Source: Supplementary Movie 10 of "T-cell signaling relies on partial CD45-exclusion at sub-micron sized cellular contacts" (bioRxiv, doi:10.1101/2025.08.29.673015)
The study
The authors film human primary CD8+ T cells meeting monolayers of U-2 OS osteosarcoma cells, to study contact formation and T-cell receptor (TCR) triggering on real cells. The TCR ligand is an ImmTAC, a bispecific protein that binds a gp100 peptide/HLA-A2 complex on the target and CD3ε on the T cell.

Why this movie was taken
To follow ligand as a proxy for TCR engagement. Targets are Hi U-2 OS ICAM-1 cells (ICAM-1 added, about 60 ImmTACs per µm²). Three panels, left to right: CD58-HaloTag (JF549), the target-cell partner of T-cell CD2, whose local accumulation the authors use to mark close contacts; ImmTAC (JF646); overlay, CD58 cyan and ImmTAC red. Both labels start on the target cells; no separate T-cell marker is shown. Spinning-disk confocal, maximum projections. The printed clock runs 00:00 to 07:20, presumably min:s. Scale bar 5 µm.

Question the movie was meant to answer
How is the ImmTAC distributed relative to CD58 while a T cell interacts with the target cells, and does this change over time?

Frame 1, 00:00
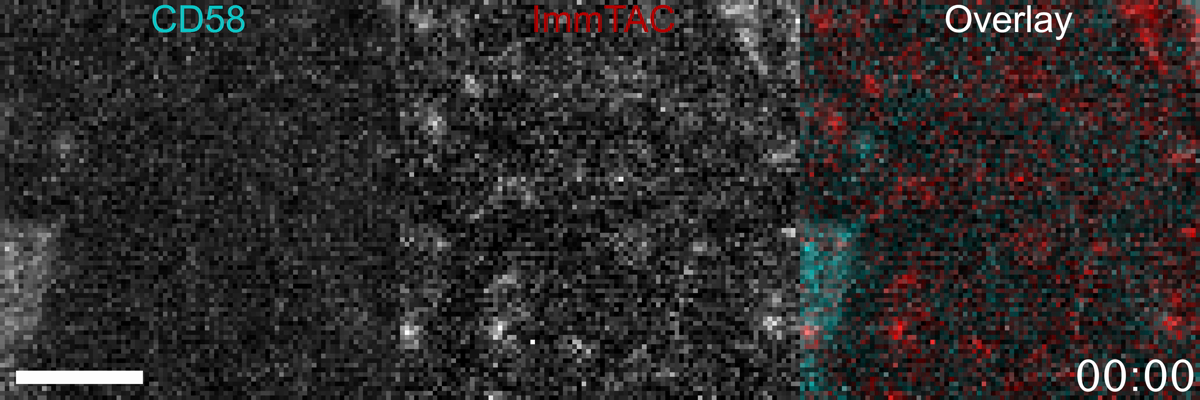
The target cell's surface carries two ligands that a CD8+ T cell will read. CD58 binds T-cell CD2, and because that complex spans only about 14-15 nm (PMC11969063), similar to TCR bound to peptide-HLA, CD58 gathers where the membranes come close enough for the TCR to reach its ligand. In other T-cell systems, large molecules such as CD45 are depleted from such close contacts, which favours phosphorylation of engaged receptors. The ImmTAC, anchored to gp100/HLA-A2, offers its free arm to CD3ε, so where it gathers should report TCR engagement, though not signalling itself. Added ICAM-1 supplies LFA-1 adhesion. The movie asks whether ImmTAC gathers inside CD58-marked contacts, and whether the two stay together.

At 00:00 most of the target surface in view looks unengaged: CD58 is low and even, and ImmTAC is spread in faint, scattered spots, probably small membrane clusters, ruffles or internalised ligand, with much of the fine grain being camera noise. Two structures at opposite edges of the field stand out. One is a CD58-rich patch, several micrometres long and sharply bounded, with little extra ImmTAC; it could be an early close contact that has not yet captured ligand, or simply a CD58-rich neighbouring cell or membrane fold. The other is an ImmTAC-rich streak without extra CD58, perhaps a fold or a cell border. Ligand can therefore be concentrated locally without a CD58-marked contact, and without a T-cell marker one frame cannot identify either structure.

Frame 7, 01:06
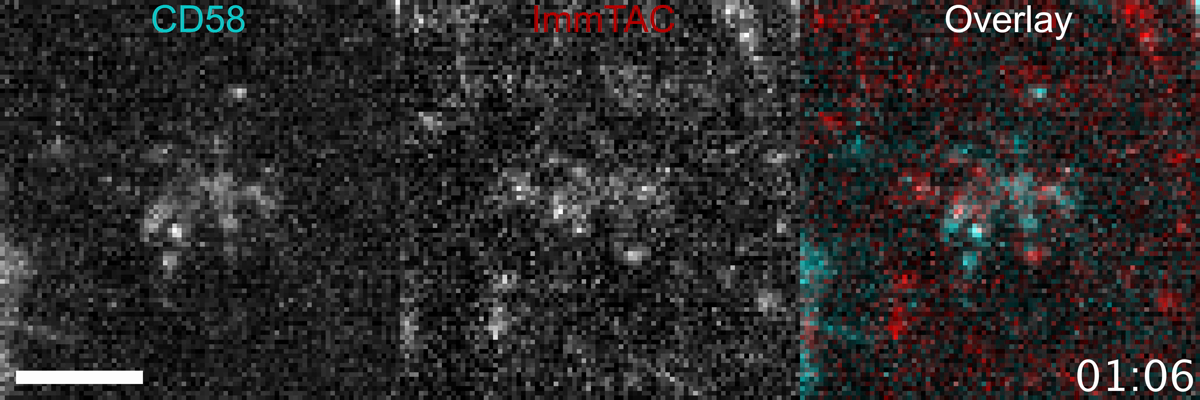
A T cell has probably landed and begun forming close contacts. Through 00:44 the central target surface shows at most a faint CD58 streak, but by 01:06 CD58 has condensed into a cluster of separate spots spanning about 5-6 µm. This is fast enough for mobile CD58 to diffuse in and be trapped by CD2. The broken pattern suggests the T cell touches down at many small sites, perhaps through microvilli or ruffles, rather than as one flat interface.

ImmTAC has gathered in the same region, so TCRs are probably already binding ligand. The overlap is only partial: some ImmTAC spots lie beside or outside the brightest CD58. Folded membrane could raise both signals, and contacts moving between exposures could produce some of the offset. Which ligand accumulated first is unresolved.

The CD58-rich patch at the edge has shrunk and still lacks matching ImmTAC, leaving its identity open.

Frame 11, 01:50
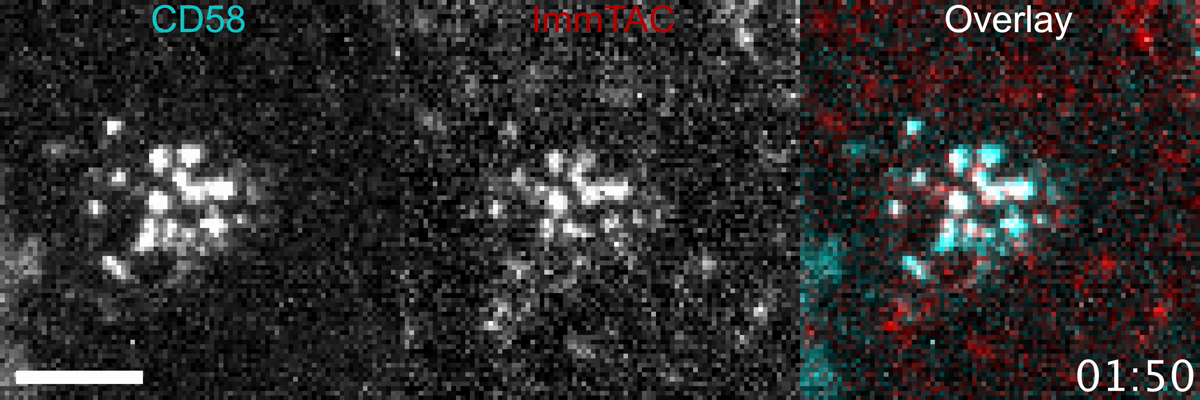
The T cell has consolidated its touchdown into many discrete close contacts, and ligand is now concentrated inside them. By 01:28 CD58 had brightened sharply into irregular, partly joined patches. By 01:50 these have become compact, brighter spots, typically under 1 µm, across a footprint of about 7 µm. CD2 binding probably traps diffusing CD58 and holds the membranes together, so each site reinforces itself, while T-cell actin probably keeps reshaping the sites.

ImmTAC already followed the CD58 pattern at 01:28 and follows it most closely now, including a shared elongated patch, so the loose overlap at 01:06 was transitional. This fits TCRs capturing ligand within CD58-marked contacts. The outlying CD58 spots carry ImmTAC too, but several hold only about half as much per CD58 as the bright central ones, while others nearly match them; the leaner ones may be younger contacts or hold fewer TCRs. That uneven ratio argues against membrane folding alone, which should raise both labels similarly.

The CD58 patch at the edge stays diffuse and ImmTAC-poor, making a neighbouring cell or fold more likely than a maturing contact.

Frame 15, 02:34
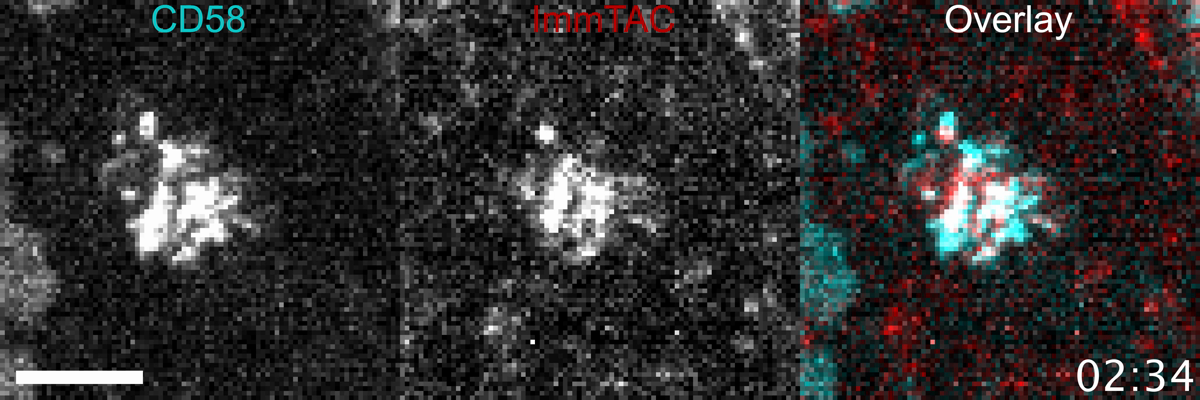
The T cell is merging its scattered touchdowns into a more continuous contact while ligand keeps building up inside it. By 02:12 the separate CD58 spots had become a crowded network, and by 02:34 they form broad patches about 5 µm across with only a few satellites. Outlying spots appear to shift inward, roughly 1 µm in 44 s if their identities hold, as expected if T-cell actin flow or contraction gathers contacts while new ones fill the gaps.

ImmTAC has become denser in the middle, so more TCRs are probably engaged. An outer CD58 spot that was relatively lean in ImmTAC at 01:50 nearly doubled its ligand signal by 02:12 and is still ligand-rich, supporting the idea that such spots were younger contacts.

The fine match is loosening, however: ImmTAC dominates some inner seams while CD58 dominates much of the outer edge. This may be early sorting of TCR from CD2 complexes, but motion between exposures and display saturation could exaggerate it.

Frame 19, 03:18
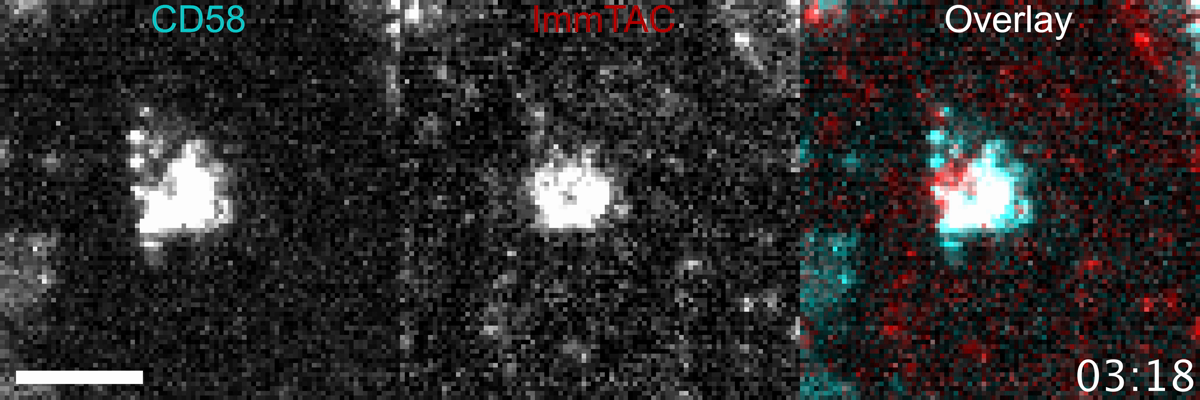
The T cell has drawn its contacts into one compact interface, with engaged ligand packed into most of it. The two large CD58 patches had joined around a small gap by 02:56. By 03:18 they form a nearly solid mass about 4 µm wide, down from a footprint of roughly 6 µm, with a few satellites along one side. Centripetal actin flow or contraction probably sweeps the contacts together, as at other T-cell synapses.

ImmTAC has condensed from streaks into a dense disc about 3 µm across. As the disc brightens, displayed ImmTAC outside it falls by about a third, and outer CD58 now carries clearly less ligand per CD58 than at 02:34. Gathering of ligand already captured can therefore explain the disc; saturation hides whether more TCRs have also bound. The ligand-rich outer spot from 02:34 is no longer distinct; it may have merged inward or come apart.

Sorting remains partial. CD58 forms a fringe beyond ImmTAC on several sides, while an ImmTAC-rich zone fills a CD58-poor notch at one edge. This lopsided offset is not yet a central TCR cluster ringed by CD2.

At a far corner of the field, CD58 has begun to build up beside the ImmTAC streak present from the start, perhaps a second contact or a moving cell border.

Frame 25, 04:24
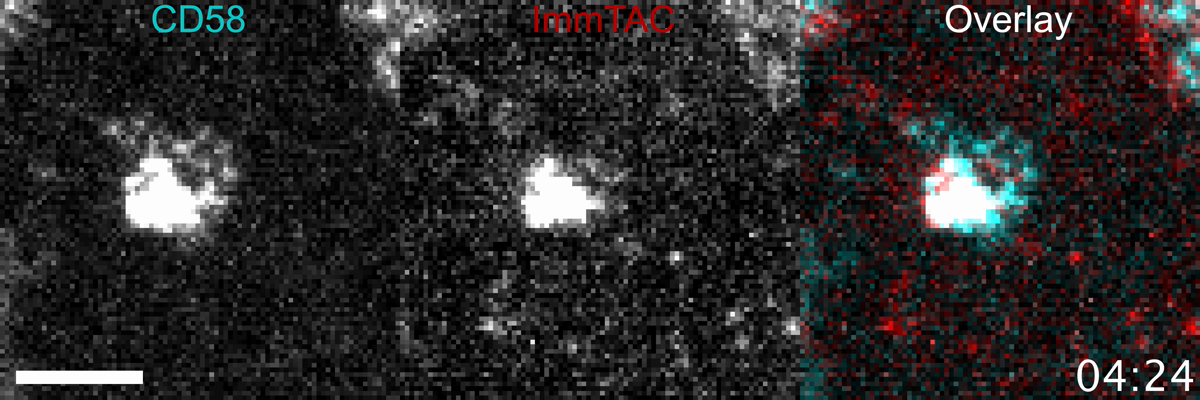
The T cell keeps engaged ligand in one stable core while still remodelling close contacts around it. ImmTAC has changed from a grainy disc to a solid patch just under 3 µm across, so engaged TCRs are probably packing together, although saturation prevents judging whether more have bound.

CD58 is separating into two zones. Its bright core and the ImmTAC core have both shifted roughly 0.7 µm in the same direction. Isolated ImmTAC spots elsewhere on the target moved a similar distance that way, so the target surface may be carrying the whole contact. On the trailing side, solid CD58 opened around a gap by 04:02 and is now a loose lace. A faint CD58 arc also appeared farther out at 04:02, after the earlier satellites had fused inward. This fits T-cell protrusions making new contacts beside the core, though some lace could be contact coming apart.

The lace carries only weak ImmTAC, perhaps because TCRs there are few or have been swept into the core. The ImmTAC-rich notch has mostly filled with CD58, so that offset was largely transient; the lasting difference is a one-sided CD58 fringe, not a ring.

At the far corner, CD58 has continued to brighten into spots beside the ImmTAC streak, which has itself brightened.

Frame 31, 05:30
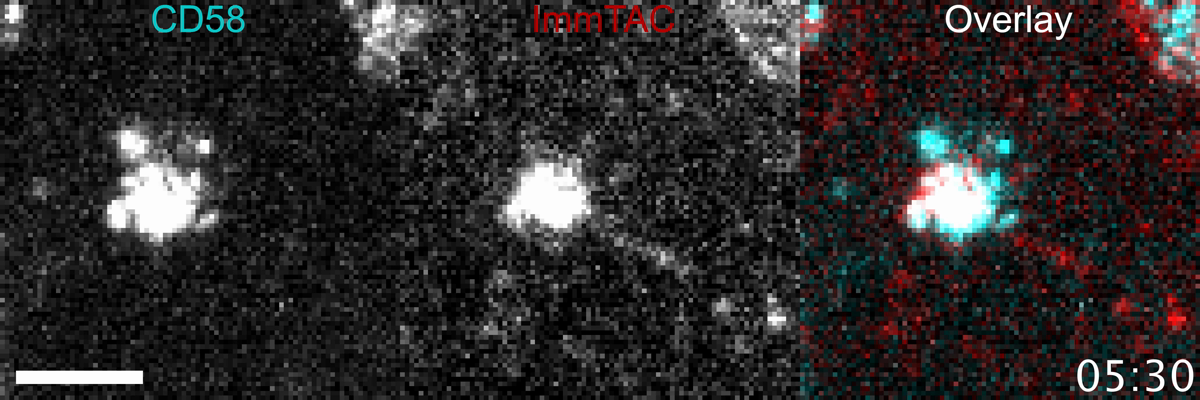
The T cell keeps its engaged ligand in one stable core while still turning over close contacts around it. The CD58 lace opened into a loop around a gap at 04:46, then collapsed by 05:08 as the core spread into part of that space, so at least some of the lace was probably gathered inward and some lost. On the opposite side the core gained roughly half a micrometre in both labels, with a small lobe rich in CD58. Nearby ImmTAC spots on the target shifted about as far the same way, so surface movement may account for much of this, and coupling of TCR to CD2 complexes is not shown.

Two CD58 spots now stand outside the core with little ImmTAC. The larger, about 1 µm, has flickered near the same place since 04:24, so youth alone no longer explains ligand-poor contacts; the T cell may have few free TCRs there, or local ligand may be depleted.

A thin, CD58-poor line of ImmTAC, patchy at 04:46 and clearer by 05:30, joins the core to an isolated ImmTAC spot that was already present before 03:18. It could be a target-cell membrane fibre or fold; directed ligand transport is not shown.

The structure at the far corner is now a cluster of bright CD58 spots, partly ring-like, with ImmTAC in and beside it, as a second contact or a folded cell border might look.

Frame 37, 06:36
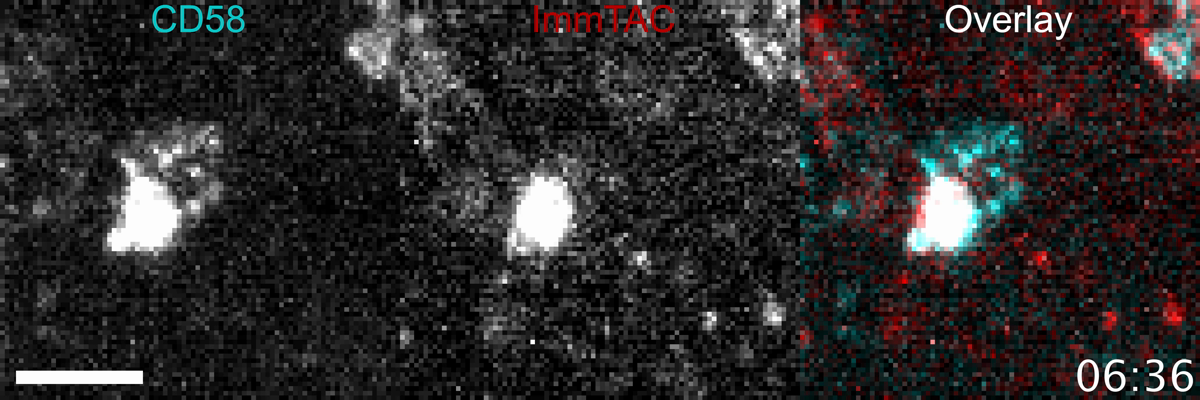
The T cell holds a ligand-rich core while spreading ligand-poor close contacts on one side. The core's ImmTAC narrows from about 3.3 to 2.5 µm but lengthens across that axis, so its area shrinks by only about a tenth; this is more a change of shape than tightening. Both ligands shift about 0.7 µm away from the CD58 fringe. A faint CD58 spot elsewhere on the target moves as far the same way, so target-surface movement explains the shift as well as T-cell actin pull does. Saturation hides whether ligand was lost or only packed closer.

The larger outlying CD58 spot opens into a small ring by 05:52, and by 06:14 both spots have given way to a lacy fan reaching 2-3 µm from the core. It rearranges in each image yet stays ImmTAC-poor, with about a third of the ligand per CD58 of the early contacts, so CD2 adhesion is probably renewed there without matching TCR capture, as in a leading edge beside a mature synapse.

The ImmTAC line fades, leaving the spot it led to. That spot closes on the core by almost 1 µm, while a more distant spot roughly keeps its separation; a retracting target fibre could explain this as well as ligand transport.

Beyond the core, on the side away from the fan, CD58 and diffuse ImmTAC begin to rise, perhaps target membrane moving into the imaged volume.

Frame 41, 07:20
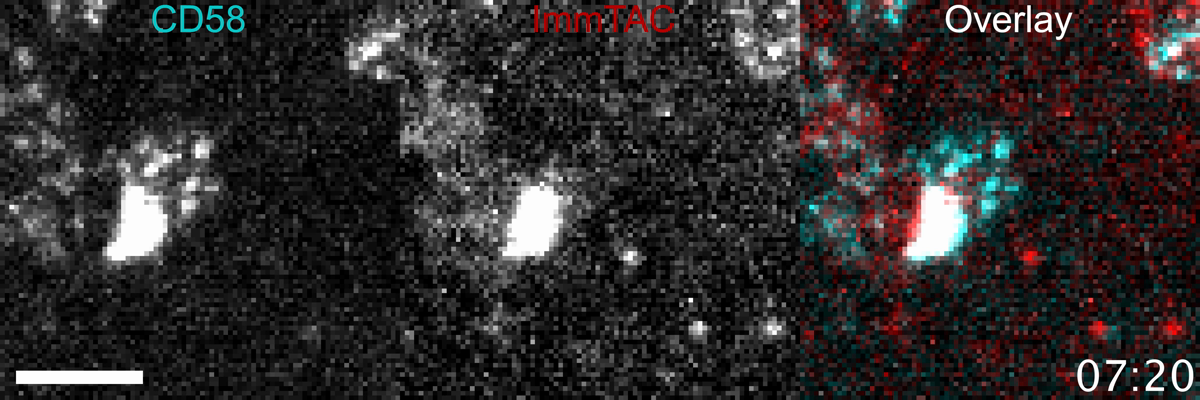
The T cell holds a split contact to the end: a ligand-packed core, with a field of small CD58-marked contacts on one side that still capture little ImmTAC. These outer contacts keep turning over. By 06:58 one is a detached radial streak about 1.5 µm long, and by 07:20 most of the fan is separate spots, probably as thin protrusions attach and let go.

The core tapers away from the fan but stays dense in both labels. ImmTAC lines one flank and CD58 the opposite one. The ImmTAC rim widens to about 0.4 µm at the end, more than the steady 0.1 µm sideways offset between the labels, so slight sorting is possible, though diffuse ImmTAC rising on that side also contributes. The core shifts by about 0.4 µm, as do isolated ImmTAC spots on the target, so target-membrane movement may carry the contact. None of those spots joins the core, so ligand delivery remains unproven.

On the far side from the fan, CD58 and diffuse ImmTAC roughly double after 06:36, with CD58 in scattered spots. Both labels rise over a broad area rather than in a compact cluster, more like moving target membrane than a new contact, though early touchdown of another cell region cannot be excluded.

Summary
A T cell, inferred because it carries no marker, appears to read the target surface by gathering ligands where the membranes come close. CD2 probably traps mobile CD58, and TCRs probably capture ImmTAC through CD3ε. At 00:00 the central target surface looked unengaged. By 01:06 scattered CD58 contacts had formed with partly overlapping ImmTAC, and by 01:50 ImmTAC filled many sub-micrometre contacts across about 7 µm. Between 02:34 and 03:18 these merged into a compact interface about 4 µm wide, probably drawn together by actin flow or contraction. From 04:24 ImmTAC held a dense core, while CD58 contacts on one side kept forming and disappearing. By 07:20 the interface was a tight core shared by both ligands beside a fan of small, ImmTAC-poor CD58 contacts.

Two other structures lie at opposite edges of the field. A CD58-rich, ImmTAC-poor patch fades away by 05:30. At a far corner, CD58 builds up from about 02:34 beside an older ImmTAC streak and both labels grow, perhaps a second contact or a folded cell border.

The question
ImmTAC accumulates within CD58-marked contacts, but the relationship changes. It overlaps CD58 loosely at 01:06 and most closely, in many small contacts, at 01:50. It then condenses with CD58 into one core by 03:18 to 04:24. Outside that core, ImmTAC per CD58 falls from about 0.6 in the early contacts to under 0.4 at 03:18 and about 0.2 from 06:14 (display units), so CD58 increasingly alone marks a changing one-sided fringe. Ligand therefore ends up in a subset of the close contacts, and no stable ring of CD58 forms around it.

The movie answers this clearly for the overall pattern in this one interaction, but only partly for detail. Saturation hides sorting inside the core and any further ligand capture there, the labels are offset by about 0.1 µm, the images are projections, the order of first accumulation is unresolved, and ImmTAC clustering does not itself show signalling.

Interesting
The late outer contacts gather CD58 without matching ImmTAC, although early ones captured both. Free TCRs or local ligand may be depleted there, or contacts may be too brief. The pattern is clear; the cause is uncertain. Labelling TCR and CD45, tracking contact lifetimes and bleaching ImmTAC beside the fan would separate these.

A CD58-poor ImmTAC line joins the core to an isolated spot at 05:30. The spot was there before the line and closes on the core by almost 1 µm as the line fades, but never joins it. A retraction fibre, endosomes or ligand-bearing T-cell fragments could explain the pair. Confidence in any identity is low. Membrane and endosome markers with faster 3D imaging would help.

The core moves with both ligands together, but isolated spots on the target move in similar directions at similar speeds. Target-surface movement could therefore explain the shift without mechanical coupling of TCR to CD2 or T-cell pulling; confidence in either of those is low. Tracking T-cell actin and a target-membrane reference, then acutely inhibiting myosin or Arp2/3, would test this.

